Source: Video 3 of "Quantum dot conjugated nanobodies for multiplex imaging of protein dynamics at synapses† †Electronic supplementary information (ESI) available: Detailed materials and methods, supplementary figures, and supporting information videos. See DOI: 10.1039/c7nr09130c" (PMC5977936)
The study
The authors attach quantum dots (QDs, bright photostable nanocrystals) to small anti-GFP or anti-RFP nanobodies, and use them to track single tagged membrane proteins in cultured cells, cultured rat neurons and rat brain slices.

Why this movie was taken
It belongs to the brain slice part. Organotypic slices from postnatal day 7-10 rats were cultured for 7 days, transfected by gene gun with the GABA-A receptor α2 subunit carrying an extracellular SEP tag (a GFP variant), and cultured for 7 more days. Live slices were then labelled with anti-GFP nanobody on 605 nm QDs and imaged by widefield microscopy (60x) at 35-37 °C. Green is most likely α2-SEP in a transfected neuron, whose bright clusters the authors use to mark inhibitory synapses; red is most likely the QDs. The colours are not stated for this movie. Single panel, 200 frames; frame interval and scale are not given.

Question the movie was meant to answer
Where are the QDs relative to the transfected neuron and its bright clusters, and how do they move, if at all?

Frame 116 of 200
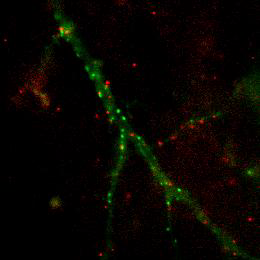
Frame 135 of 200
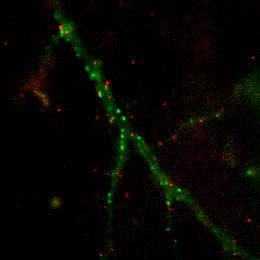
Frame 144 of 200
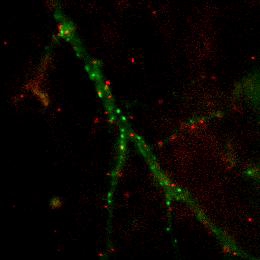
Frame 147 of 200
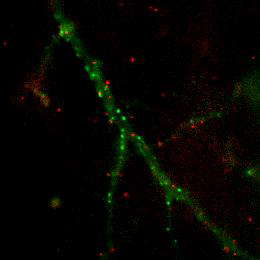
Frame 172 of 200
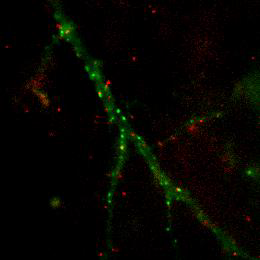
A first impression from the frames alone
A blurred QD leaves a place it kept for about 90 frames and travels to an out-of-focus α2-SEP patch. Seen: in the close-ups a soft QD blur stays in one small area in many frames from 6 to 97. It is then progressively nearer the blurred α2-SEP patch at frames 114-116, 126-131 and 143-154. It seems to pause through about frames 171-177, is nearer still at 182-194, and lies against or over the patch at 197-200. The net path is roughly two branch widths, and most sampled steps go the same way. The notes do not mention it. Inference: a receptor or particle may be moving along an unseen or defocused α2-SEP neurite and stopping at a swelling, a deep counterpart of the arrival at the twig's base. Caveats: the patch has its own flickering QD signal, so the last stretch could be a resident QD. The sampled frames also leave gaps where identity could switch.

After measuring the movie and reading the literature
A stray quantum dot wanders onto a blurred patch
In one movie of a living brain slice, one slightly out-of-focus labelled particle outside the visible neuron wandered back and forth along a line, and what is probably the same particle then reached a blurred patch of tagged receptor about 8 micrometres away, a path that random motion of a loose or weakly attached particle can largely explain.

The first reader saw a blurred quantum dot (QD) leave a long-held place and reach an out-of-focus a2-SEP patch. This is one spot in one movie, and one test goes against its continuity. Frames 132-137 are nearly dark, and the spot reappears about 9.5 px nearer the patch, a jump its own diffusion would give with P 0.0013. Travel is therefore seen up to frame 131; arrival of the same QD is inferred.

The movement itself is real. A kymograph of every frame shows the spot wander, then climb from about frame 95. Fits put it near y 189 at frames 70-96, 179 at 114-130, 169 at 138-177 and 163 from 180: 28 px, about 8 um if the supplement's scale applies. Green does not drift. The early stay is overstated, since it ran about 3 um down the line and back, and 7 of 21 later steps go backwards.

In favour of one QD, the edge site holds no lasting signal before frame 132, the old site none after 138, and brightness adds up when the spot joins a QD already in the patch: 22.6 + 15.2 before, 36.8 after. A brief flash near the edge at frames 69-70 keeps a second blinking QD possible.

What guides it? Motion along the path is about six times that across it, so a channel or process is likely, which supports part of the reader's idea. No green path is visible. A speed like the spot's occurs in 0 of 43 on-neuron tracks and 2 of 10 other off-neuron tracks, which favours a loose or nonspecific QD. But 7 of those 10 are slow, focus was not matched, and receptors moving between synapses in culture come close (D 0.07, IQR 0.04-0.13; PMC5500312). Receptor identity is untested.

Directed travel is not needed: diffusion gives such a run in about 5% of simulated movies, and a plateau this quiet in 38%. Capture is not shown.

The paper names off-cell QDs, attributes them to extracellular space and discards them. It draws similar linear tracks in Fig. 4f, and in Fig. 4e a linear run ending in a cluster. SI Video 4, an enlargement of this very movie, shows a shaft QD doing so. I judge this an ordinary single track of a known kind; all that is left as new is the probable end of this one off-neuron QD at a defocused patch.

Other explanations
(a) a2-SEP receptor on an unseen neurite: for, a linear path ending in an a2-SEP patch, and published receptors that move faster along dendrites; against, 0 of 43 on-neuron tracks this fast and no green bridge. About 30%.
(b) Two QDs, one lost and another appearing at the patch edge: for, the dark gap, the jump (P 0.0013) and the flash at 69-70; against, no lasting signal at the edge site before 132, none at the old site after 138. About 35%. It would cancel the arrival but not the approach at 95-131.
(c) Directed transport or internalised vesicle: for, slight upward curvature of MSD along y and the P values near 0.05; against, 7 of 21 steps go back. About 5-10%.
(d) Drift, focus change or compression: drift excluded (green 0.0 px); compression may roughen positions by about a pixel. About 2%; focus change may explain the dark gaps.
(a) and (c) concern what the particle is and how it moves; (b) concerns identity, so figures do not sum to 100%.

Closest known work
Nearest: PMC5977936 (source, opened). Same: off-cell QDs in linear tracks, and a run that ends in a cluster (Fig. 4e, SI Video 4). Left as new: only that this one off-neuron QD probably ends at a defocused patch.
PMC5500312 (opened, passages): GABA-A receptors move between inhibitory synapses in about 15% of synaptic trajectories (n = 179), D 0.07 (IQR 0.04-0.13) um2/s, faster along the dendrite; the same run-and-stop kind if this QD is receptor-bound, but in cultured neurons over 2-4 um.
PMC4793083 (opened, passages): anti-GFP QDs in acute slices, some along GFP-positive dendrites, others rapidly diffusing in the extracellular space; D1 receptor, acute tissue.
PMC12767062 (opened, passages): extracellular QDs in acute mouse slices, wild-type median D 0.045; no receptor target.
PMC3418229 (opened, passages): GABA-A receptors dwell for seconds at inhibitory synapses (gamma2, 7.1 s); dissociated neurons.
PMC9663900 and PMC4915597 (opened, passages): diffusion capture in culture; GLT-1 QD tracking in slices.

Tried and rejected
Drift: 0.0 px. Green as one repeated still: no bleaching (25.9 to 25.4), and Methods say neurons were identified with GFP filters before the QD images, but the texture test did not separate green from live red (0.75 and 0.91 against 0.53 and 0.87), so it stays likely, not shown. Faint green bridge below y 175: none above flanks. Fixed-box brightness of the path: spoiled by a background gradient, replaced by fits and apertures. Median-subtracted tracking at frames 20-43: unreliable, frames 26-43 dropped. The resident QD cannot be told from the mobile one after the merge. Off-cell QDs in SI Videos 1 and 2: fixed-box maxima mix gaps and cell-edge spots, so no value is used as evidence. The first draft said D resembled mobile off-neuron QDs without counting; counted now, most off-neuron tracks are slow.

